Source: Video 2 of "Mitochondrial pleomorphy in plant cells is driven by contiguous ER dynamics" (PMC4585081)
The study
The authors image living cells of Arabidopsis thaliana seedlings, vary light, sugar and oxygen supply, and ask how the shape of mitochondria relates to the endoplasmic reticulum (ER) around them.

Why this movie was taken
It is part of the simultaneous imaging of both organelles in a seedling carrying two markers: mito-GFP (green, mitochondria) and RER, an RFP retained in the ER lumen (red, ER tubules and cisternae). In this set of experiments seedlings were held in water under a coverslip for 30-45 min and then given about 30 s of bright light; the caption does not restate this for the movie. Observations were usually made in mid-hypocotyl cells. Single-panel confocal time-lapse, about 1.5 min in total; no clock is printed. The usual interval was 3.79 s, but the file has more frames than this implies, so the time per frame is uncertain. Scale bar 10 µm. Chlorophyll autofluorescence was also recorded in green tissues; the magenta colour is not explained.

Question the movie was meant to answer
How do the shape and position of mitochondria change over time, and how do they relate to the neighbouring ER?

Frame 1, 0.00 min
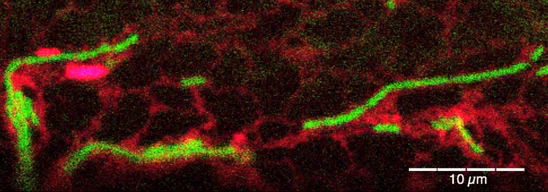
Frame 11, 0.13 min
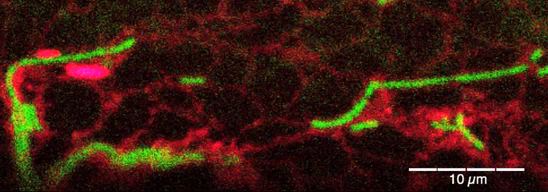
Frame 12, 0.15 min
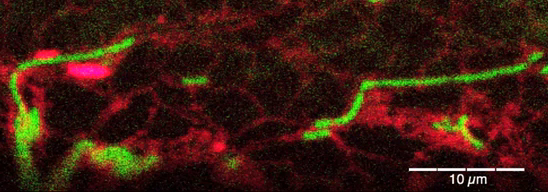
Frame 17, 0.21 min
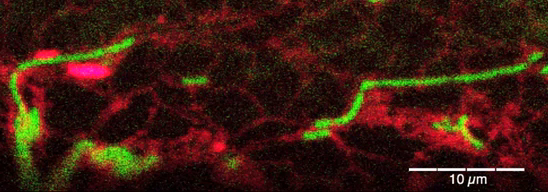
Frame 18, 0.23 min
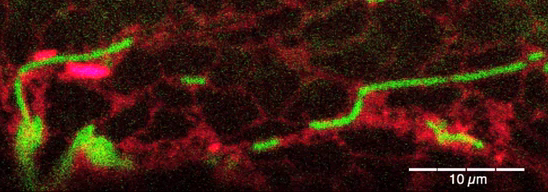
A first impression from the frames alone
One ER apex becomes a bridge by which three mitochondria in turn pass from the lower to the upper route. Seen: the 5 µm limb starts with its tip on the lower strand, then leaves by its other end along the upper route from the ER apex (frames 30-54). The apex narrows to a stalk (54-84). The 2.3 µm piece climbs along this strand (84-96), and the 4 µm piece follows after the strand has shifted about 3 µm (104-114). RER remains after they pass. The first long-mitochondrion break lies at this junction. Inference: it could be an ER/actin crossover. An organelle spanning it would be pulled along two tracks, which could produce the kink and the parting. The notes treat the stalk and the later routes separately.

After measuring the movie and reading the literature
Mitochondria share a moving ER side road
In one plant cell, three of four mitochondrial pieces passing one spot took the same drifting side branch of the endoplasmic reticulum, and the one break near that branch fell close to a spot that already looked thin; what caused either was not tested.

No actin was imaged and only one junction was seen, so the proposed crossover and its pull are untested. What can be counted is this: of four mitochondrial pieces passing one place in one cell, three took an ER side branch and one went straight on. The three come from two apparent parents.

The file has about 20 distinct images, 4 s apart. In frame 1 a long mitochondrion is bent over an ER triangle, its limb on a lower strand and its body on an upper one. By frames 36-42 the limb has parted at the apex and leaves by the end that had faced the body, as a 5.3 µm piece. The triangle thins to a stalk. A second mitochondrion, already gapped at frame 66, gives pieces of 2.3 and 4.1 µm. These take the stalk in frames 84-96 and 96-114, and ER remains after each.

The stalk is not a fixed bridge. It shifts about 8.8 µm while a parked mitochondrion moves 0.5 µm the other way. Between 84 and 96 it looks beaded and jumps, so that it is one structure throughout is inferred.

The junction is not clearly the cause of the break. A dip in green signal lies 5.3-5.5 µm from the tip in frames 1-18, at first 2.8 µm from the kink, whose distance from the tip then falls. Automatic tracking lost the dip after frame 18, the traced length shrank by about 1 µm, and a second dip never broke, so their meeting is an inference. Only 1 of 3 partings in this movie is at the apex. A mitochondrion in Video 4 stays bent without visible parting, but the text links that movie to a fission-impaired line. The thin places could also be borders between mitochondria already separate.

The likeliest account is ordinary movement along a remodelling ER branch and its presumed actin track. Figure 3D of the source shows this event, marks the thin site in mid-limb and says the ER rearranges; the text links mitochondrial movement to ER organisation. It does not describe successive pieces using one shifting branch. Lateral ER sliding, shared curved actin tracks and ER at constrictions are known. Eight searches gave no account of the combination. None of four other movies repeats it in sampled frames. Interest is low to modest.

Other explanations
Probabilities overlap; several can hold together.
1. The junction causes bend and break by two-track pulling (about 15%). For: parting at the apex, limb leaves by its other end. Against: 2 of 3 partings are not there, and a dip was visible earlier. Pulling was not measured.
2. The long mitochondrion was already two or three, end to end (about 30%). For: dips 0.60 and 0.72 in frame 1; freed limb about 10% brighter than the body, 151-154 against 135-138. Against: focus or thickness could do this; the third piece is nearly the same brightness as the body (138-141). If true, there was no fission in view.
3. Moving mitochondria drag the ER (about 15%). For: same direction. Against: the branch shifts between passages too, frames 54-78.
4. The later branch is a new tubule (about 20%). For: the 84-96 jump and beaded look. Against: steps are otherwise small.
5. Drift, splicing, noise (under 3%): against, checks.

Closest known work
Nearest: PMC4585081, the source (opened): same event as fission with ER alignment and rearrangement and a marked thin site. Left as new: several pieces taking one shifting ER branch, and the kink's changing position relative to the thin site, both n=1.
PMC4688345 (opened): moss; 88% of constrictions co-localise with ER tubules, constrictions need not divide, ER stays on both new ends. No traffic route.
PMC4033215 (opened): plant ER tubules slide laterally and form junctions; myosin XI tails change ER persistence. No mitochondria imaged.
PMC3953408 (opened): Arabidopsis root-hair mitochondria turn on shared circular F-actin. Actin, not ER, imaged.
PMC5461480 (opened): myosin Va liposomes go straight 62% of the time or turn at actin crossings, tug-of-war model. In vitro, no fission.
PMC13680970 (opened): ER hitchhiking versus motor models; ER boosters sped up only Golgi and peroxisomes, which does not favour ER carrying mitochondria.
PMC10726010 (opened): plastids move with ER at contacts.
PMC10998583 (abstract only): tensile force drives a type of mitochondrial fission with ER wrapping.

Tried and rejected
Rejected: stage drift; duplicate frames giving false persistence; the kink as origin of the dip (in frame 1 they are 2.8 µm apart). Inconclusive: limb/body brightness as a test of prior separation; random placement, which tests ER contact but not junction preference; automatic dip tracking after frame 18, which failed. Not run: junction-versus-random bending score, full tracking of the other movies, Video 1, actin (not imaged).

